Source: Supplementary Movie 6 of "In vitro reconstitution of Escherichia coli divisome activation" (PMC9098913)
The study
The authors put purified E. coli cell division proteins on glass-supported lipid bilayers and image them by TIRF microscopy, comparing wild-type FtsA, a membrane anchor for FtsZ, with the mutant FtsA R286W. There are no cells.

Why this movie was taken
It is part of the experiments on the cytoplasmic peptide of the late division protein FtsN, with FtsA R286W. The His-tagged peptide was first attached to membranes containing 0.25% Tris-NTA lipids; FtsA R286W (not fluorescent here) and 1.25 µM FtsZ were then added. Top row, grey: Alexa488-FtsZ. Bottom row, magenta: Cy5-FtsNcyto-His6. The four columns are separate conditions with 0.1, 0.2, 0.4 and 0.8 µM FtsA R286W, left to right. Scale bars 5 µm. Acquired at 2 s per frame; the printed clock (min:s) runs from 00:00 to 12:54. The file has 237 frames, fewer than 2 s steps would give, so the interval between movie frames is unsure. The paper does not say what the bright spots in the magenta channel are.

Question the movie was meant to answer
How are FtsZ and the FtsN peptide distributed on the membrane over time, how do the two patterns compare, and does this depend on FtsA R286W concentration?

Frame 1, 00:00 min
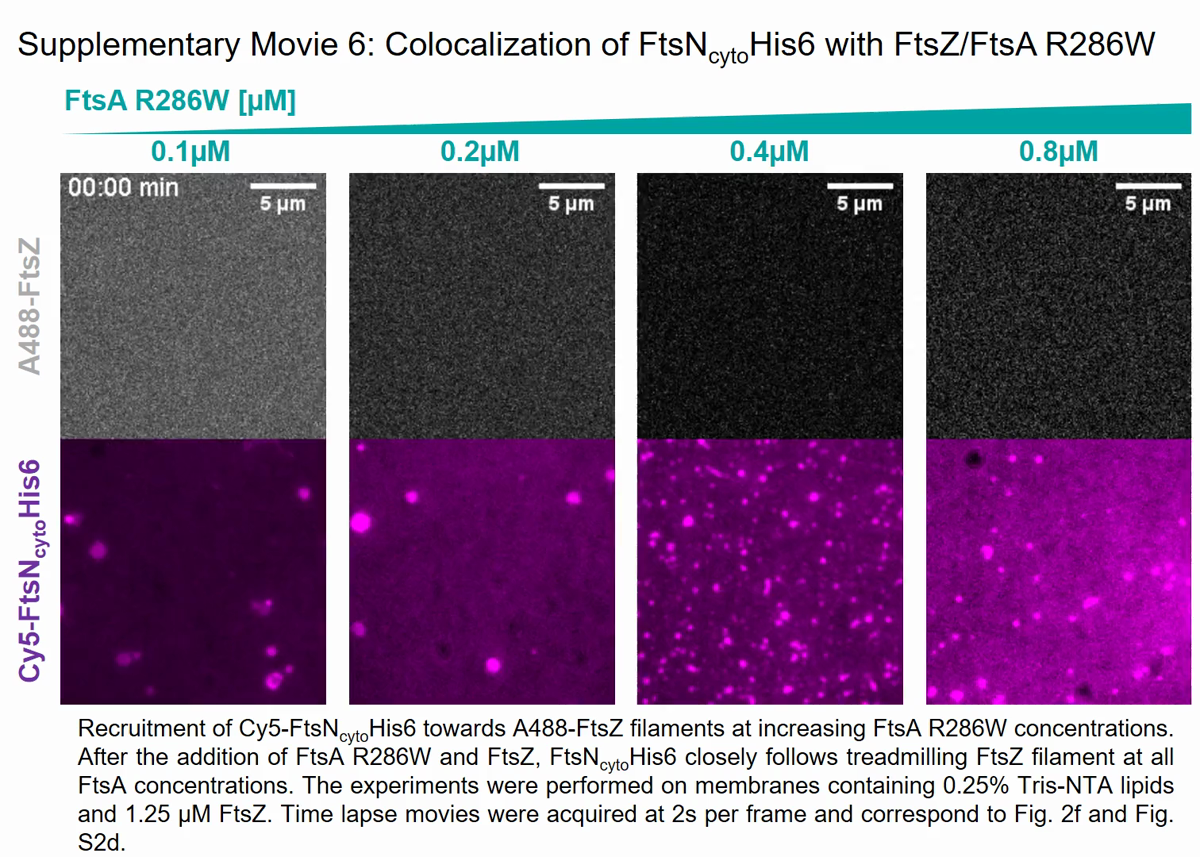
In a dividing E. coli cell, FtsZ polymerises with GTP into filaments that treadmill, gaining subunits at one end and losing them at the other. FtsZ cannot bind membrane itself, so FtsA anchors it through an amphipathic helix. FtsA also binds the cytoplasmic tail of FtsN, linking the filaments to the proteins that activate septal wall synthesis. In other work, R286W behaves as a hyperactive FtsA, thought to self-associate less and so bind partners more readily. Here the His-tagged tail is held on Tris-NTA lipids, a stand-in for FtsN's transmembrane anchor that should leave it free to diffuse in the bilayer. The experiment asks whether FtsA R286W, itself invisible, can draw this mobile peptide into the FtsZ pattern, and how much is needed.

For now the peptide is on the membrane without any filament pattern: Cy5-FtsNcyto forms a fairly even haze, plus bright spots that are most numerous at 0.4 µM and may be peptide clusters or adhering vesicles. FtsZ has no visible filaments at any FtsA concentration, only featureless signal, so it has either not arrived or not yet assembled on the membrane. The spots therefore precede any FtsZ pattern and cannot be counted as recruitment. Brightness differences between columns may reflect display scaling.

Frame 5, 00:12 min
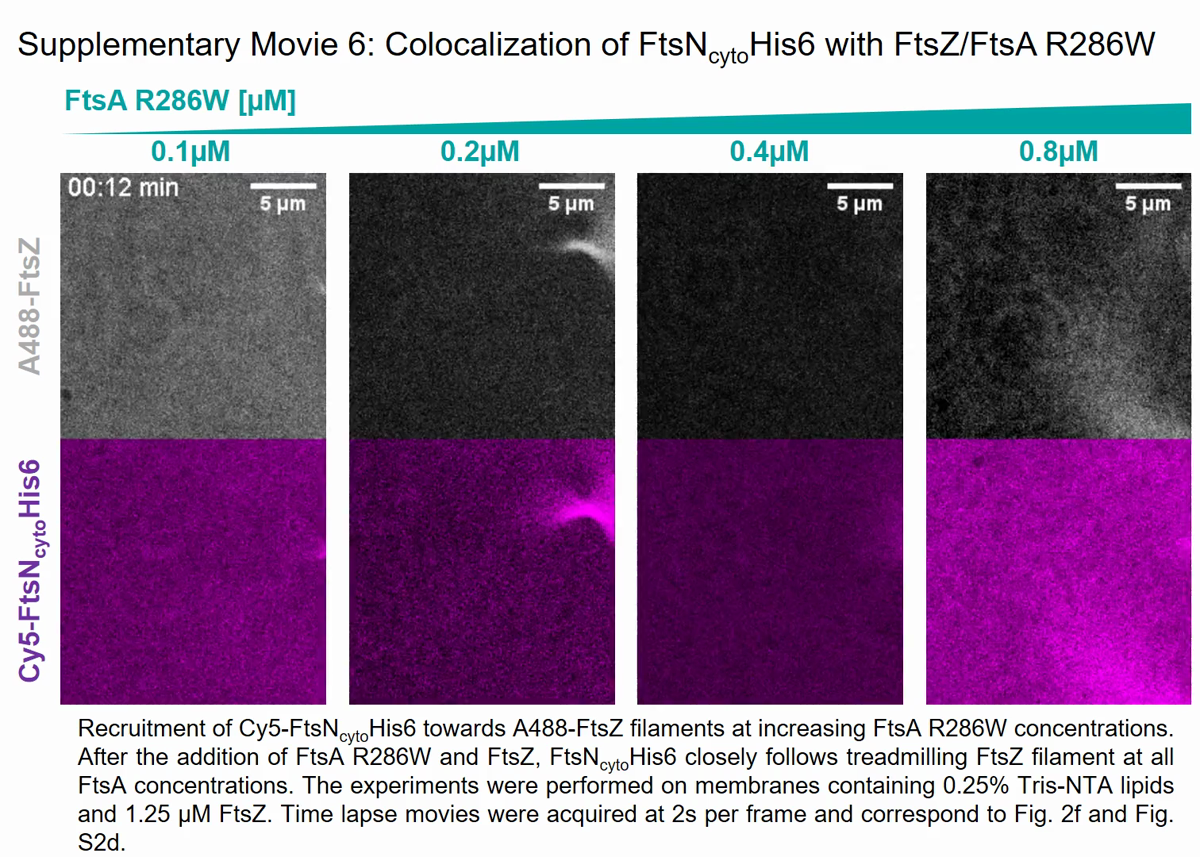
FtsZ has not visibly assembled on any membrane; the membrane itself has dropped out of clear view as the proteins are added. The peptide bodies fade in place in all four separate experiments, to about half by 6 s, a quarter by 8 s and none by 12 s at 0.1 to 0.4 µM, leaving grainy signal and faint diffraction rings. Such identical steps look like frames from before and after a focus loss being averaged, not clusters dissolving or peptide moving to FtsZ.

At 0.2 µM FtsA R286W a bright arc appears at one edge by about 6 s and strengthens in both proteins. It is unlikely to be a filament bundle: in the matching wild-type FtsA movie, the same arc appears at the same edge, in both channels and at two other concentrations, while the membrane is out of view. It is probably stray or out-of-focus light. The smooth FtsZ glow at 0.8 µM, with brighter peptide on that side, probably belongs to the same illumination pattern. Neither is evidence for recruitment. At 0.1 and 0.4 µM there is at most a trace at the edge.

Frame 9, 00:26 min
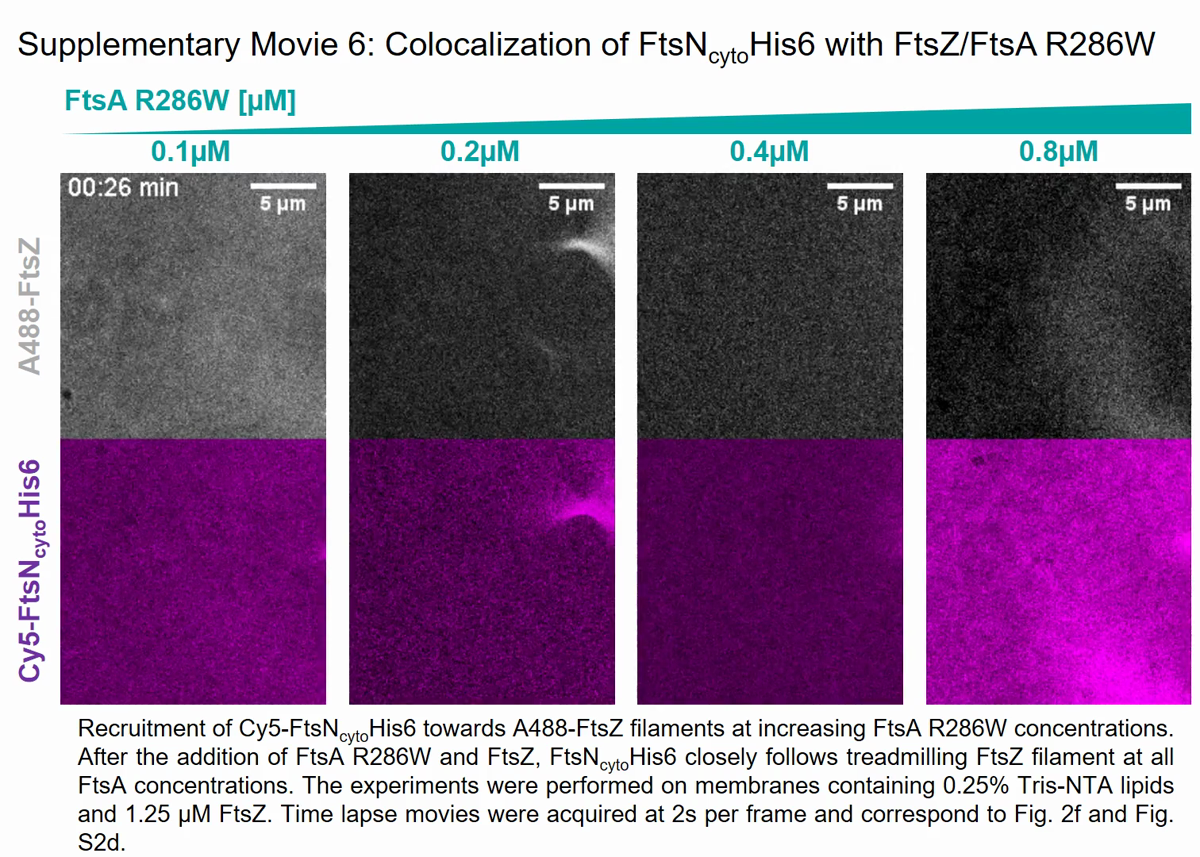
FtsZ still shows no filament network, and because the membrane is out of clear focus the movie cannot say how much has bound. At 0.4 µM FtsA R286W the FtsZ signal roughly doubles and stays even between about 18 and 26 s, as expected if protein is arriving near the bilayer. FtsZ still in solution, or a change in illumination or focus, would look the same. At 0.1 µM FtsZ changes little.

At 0.2 µM a faint, thin streak appears in FtsZ by 26 s, away from the edge arc. No matching line appears in Cy5-FtsNcyto, and no filaments are resolved around it, so it is as likely to be stray light as an early bundle. The arc stays in place in both channels, as a feature of the illumination would.

At 0.8 µM the FtsZ glow dims and spreads while the peptide stays bright on that side. The two glows therefore do not report a shared structure on the membrane, and peptide recruitment remains untested at this stage.

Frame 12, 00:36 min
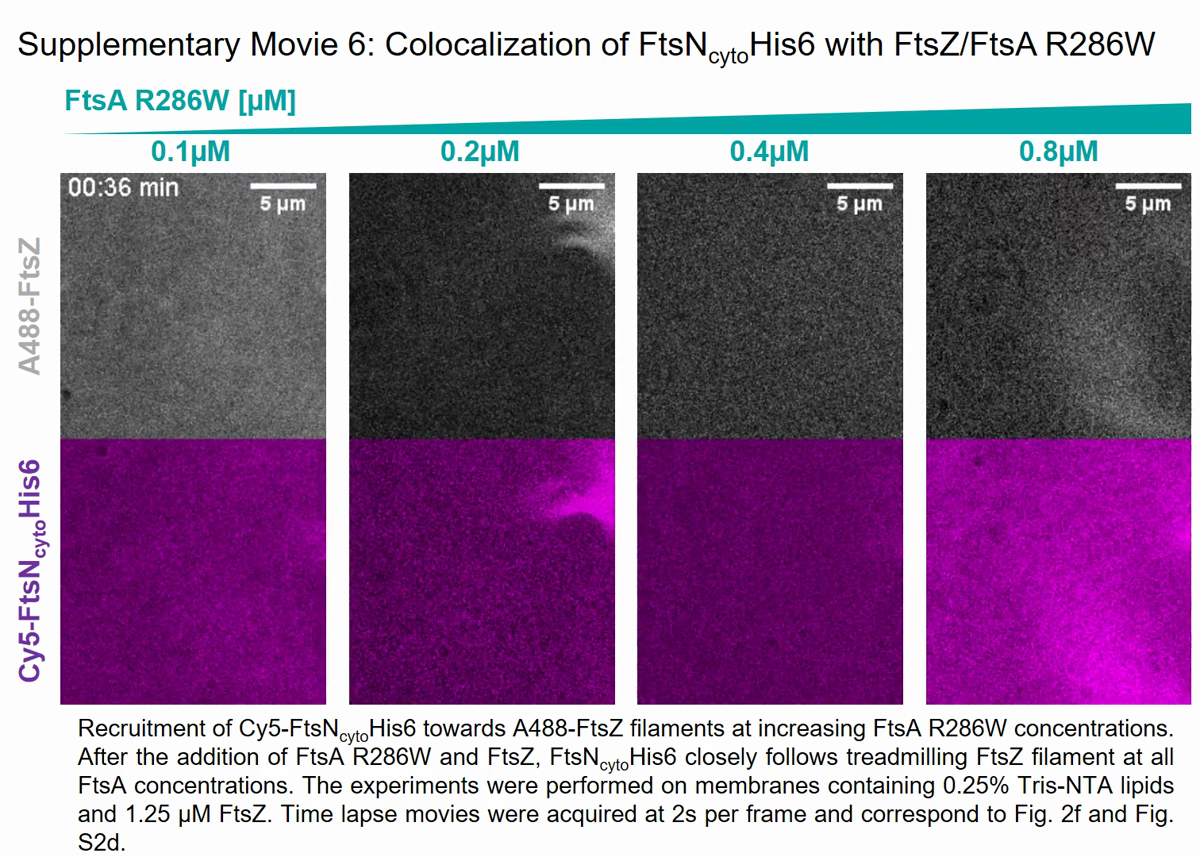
FtsZ has still not produced a resolved network at any FtsA R286W concentration. At 0.2 µM the edge arc splits into several strands between about 32 and 36 s, and Cy5-FtsNcyto fans out in the same place. Treadmilling in comparable assays covers tens of nanometres per second (34 nm/s in membrane-bound FtsZ rings, PMC5979038), so a change of a micron or more in 4 s is far too fast for it. Because the same arc appears in the wild-type FtsA experiments, a shift of stray or out-of-focus light as the sample settles explains the change better than filaments moving. The faint FtsZ streak is gone by 32 s, so it was not a lasting bundle.

At 0.8 µM the FtsZ glow brightens and then weakens within 10 s without a matching peptide change, which again argues against a stable co-assembly. At 0.1 and 0.4 µM both proteins remain essentially even. The spatial patterns of the two proteins show no correlation away from the arc, so recruitment has not been detected.

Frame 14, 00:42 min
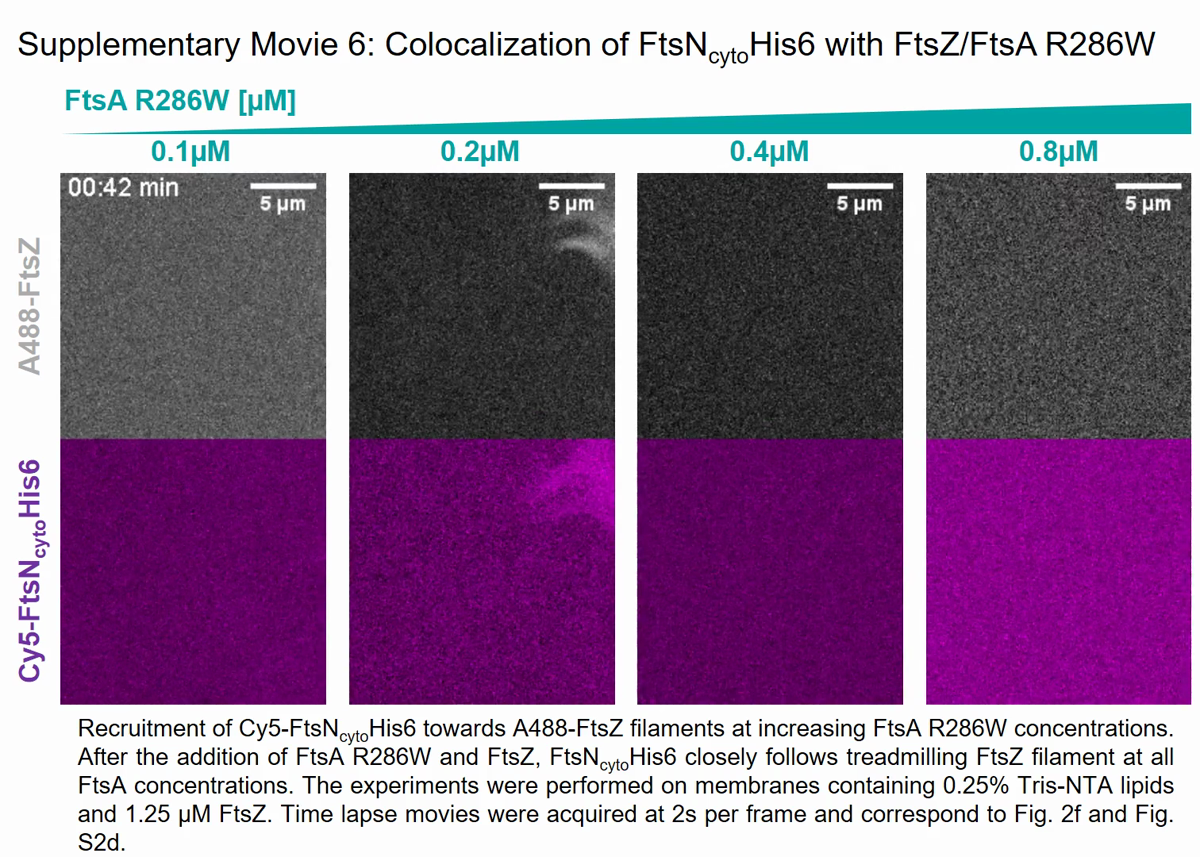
The movie gives almost no information on membrane structure here: both proteins look even across most of the field, and FtsZ shows no filaments at any FtsA R286W concentration. At 0.8 µM the FtsZ glow and the Cy5-FtsNcyto brightness beside it weaken by 38 s and are gone by 42 s. A membrane-bound peptide would probably need tens of seconds to even out over about 10 µm by diffusion. Smaller unevenness at 0.1 and 0.4 µM disappears together with fixed dark specks, in separate experiments, so altered focus or illumination explains this better than loss of recruitment.

At 0.2 µM the edge arc draws back to a narrower shape in FtsZ by 42 s, while the peptide channel keeps a broader, dimmer fan. Stray light at two wavelengths can differ in this way. The arc therefore says nothing about FtsNcyto binding to FtsZ filaments.

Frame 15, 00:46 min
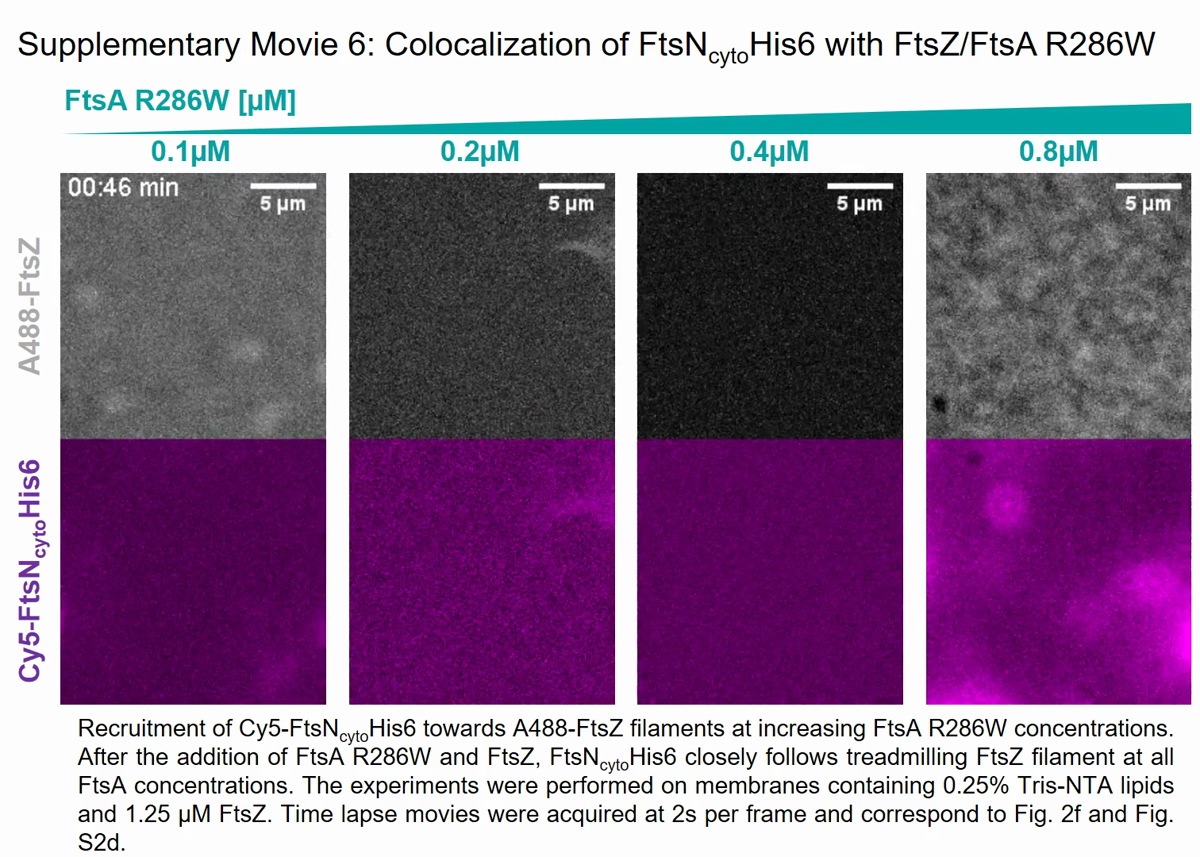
FtsZ shows its first membrane-wide texture at 0.8 µM FtsA R286W: by 46 s its even signal has become a mottle of brighter and darker patches up to about a micron across. With the most anchor available, this could be a dense network of short filaments or bundles, blurred by poor focus. However, no individual filaments are resolved, and the abrupt change could be returning focus revealing structure already there. Cy5-FtsNcyto does not share the mottle. It shows broad, round glows with no FtsZ counterparts, probably out-of-focus aggregates or vesicles, so recruitment is not yet visible.

At 0.1 µM several blurred FtsZ spots appear, only one with a clear faint peptide match. At 0.2 µM the edge arc dims in both channels, as stray or out-of-focus light should when the membrane comes back into view. At 0.4 µM FtsZ dims evenly without any pattern. The uniformity at 42 s was therefore probably an imaging effect, not truly even protein.

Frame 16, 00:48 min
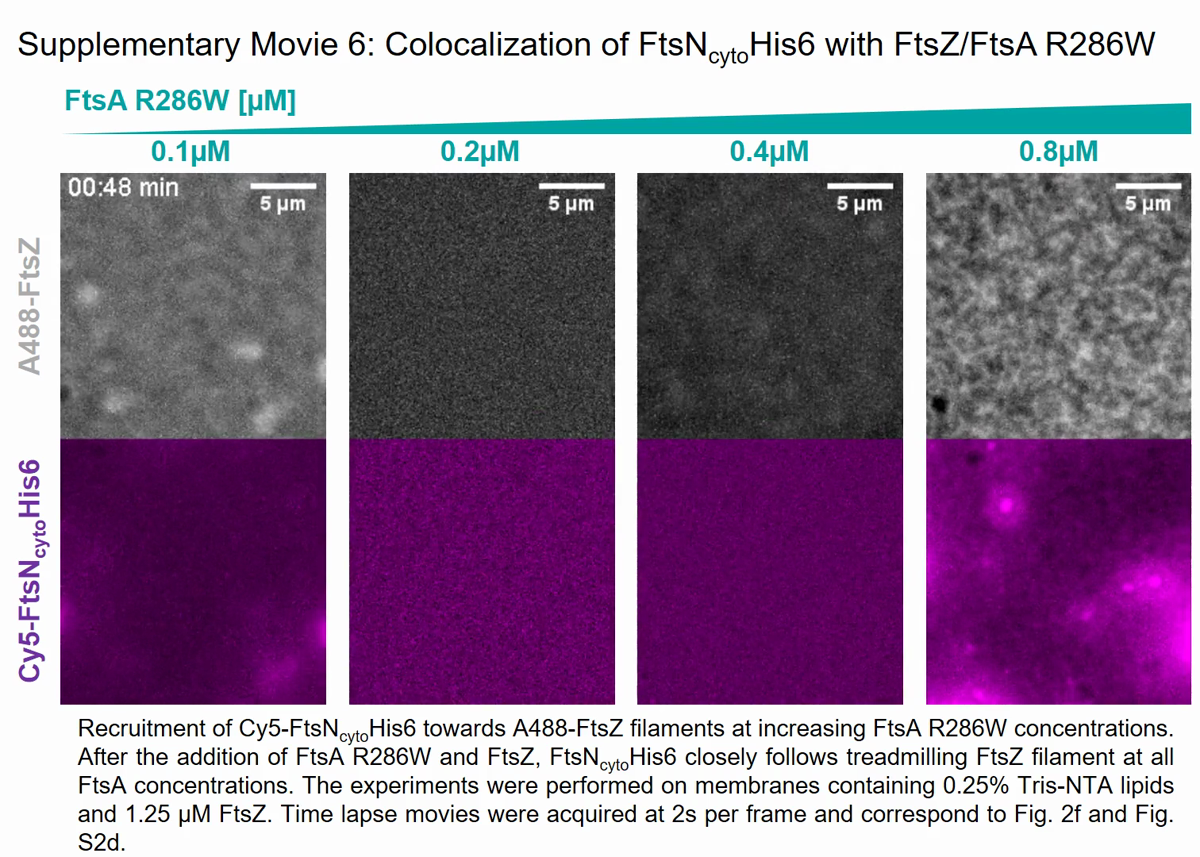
FtsZ at 0.8 µM FtsA R286W now appears as a membrane-wide mesh: the blurred mottle of 46 s has sharpened within 2 s into short, branching bright strands around darker gaps, probably crowded filaments or small bundles held down by abundant anchor. Cy5-FtsNcyto sharpens at the same moment, its round glows gaining compact bright cores, so returning focus explains most of the change. The network was therefore probably assembled before it became visible, and its start cannot be timed here.

The peptide cores have no clear FtsZ counterparts, which fits aggregates or vesicles on the membrane. Between them, however, faint peptide texture already lines up in part with the FtsZ mesh. FtsA R286W may therefore be holding peptide along the filaments as soon as either can be seen.

At 0.1 µM FtsZ's spots are crisper and a faint mottle shows between them, while at 0.4 µM its signal rises with only vague patches; the peptide clearly mirrors neither. At 0.2 µM the edge arc has vanished from both channels. Because focus differs between columns, the stronger network at 0.8 µM is not yet proof of FtsA dependence.

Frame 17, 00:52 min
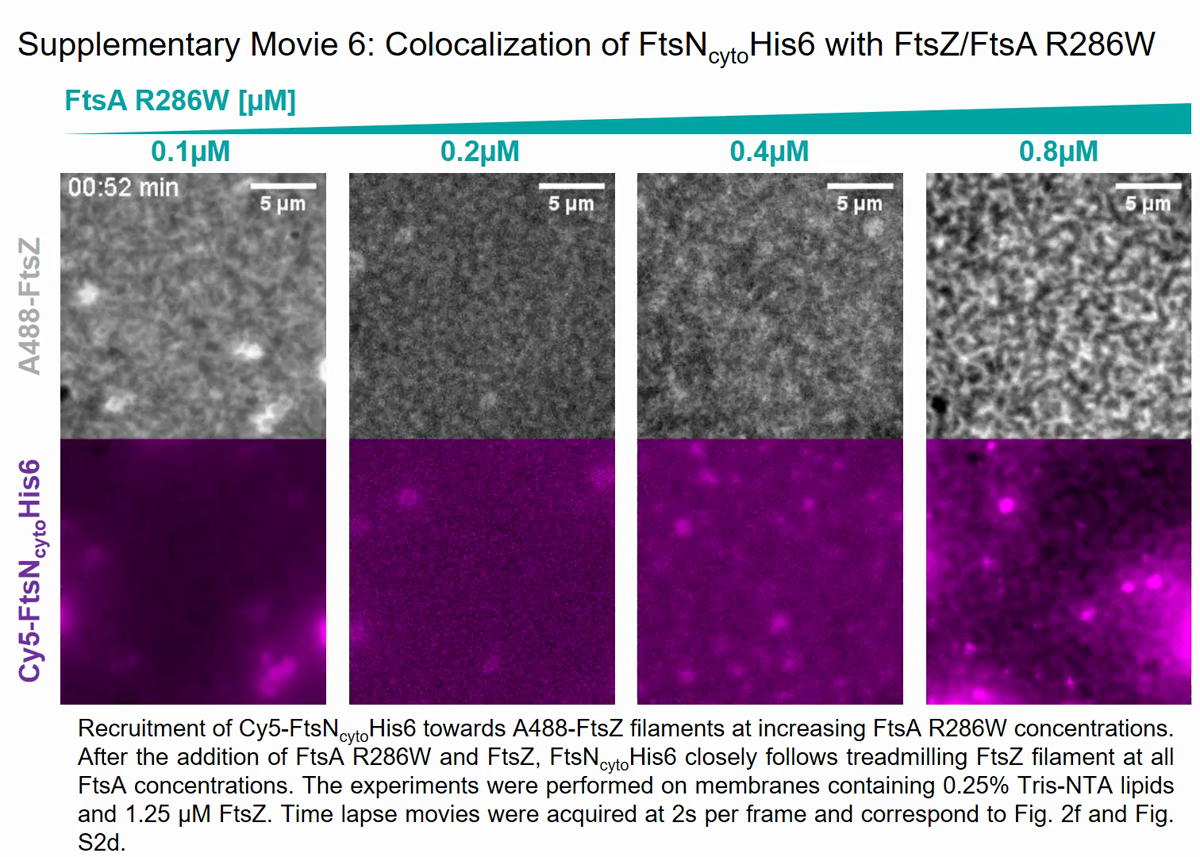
FtsZ now forms a textured layer on all four membranes, and at 0.8 µM FtsA R286W it resolves into a crisp, branching mesh of strands around submicron gaps, as expected if abundant anchor holds down many short filaments or bundles. At 0.1 µM a coarser mesh is emerging, at 0.4 µM cloudy patches and at 0.2 µM only a faint grain. Because detail sharpens in both proteins together, recovering focus remains likelier than assembly within 4 s.

At 0.8 µM Cy5-FtsNcyto shows a fine mesh wherever glare is weak, and it overlaps the FtsZ mesh closely (spatial correlation about 0.8 once a constant offset of about 0.3 µm between the two channels is allowed for). The mobile peptide is therefore probably already bound to FtsA along the filaments. At 0.1 and 0.4 µM the match is partial and still blurred, and at 0.2 µM it is not detectable.

Peptide spots appear at 0.2 and 0.4 µM. Several at 0.2 µM coincide with faint FtsZ spots, suggesting vesicles or aggregates carrying both proteins, whereas most at 0.4 µM lack clear partners. Spots are therefore a poor measure of filament recruitment.

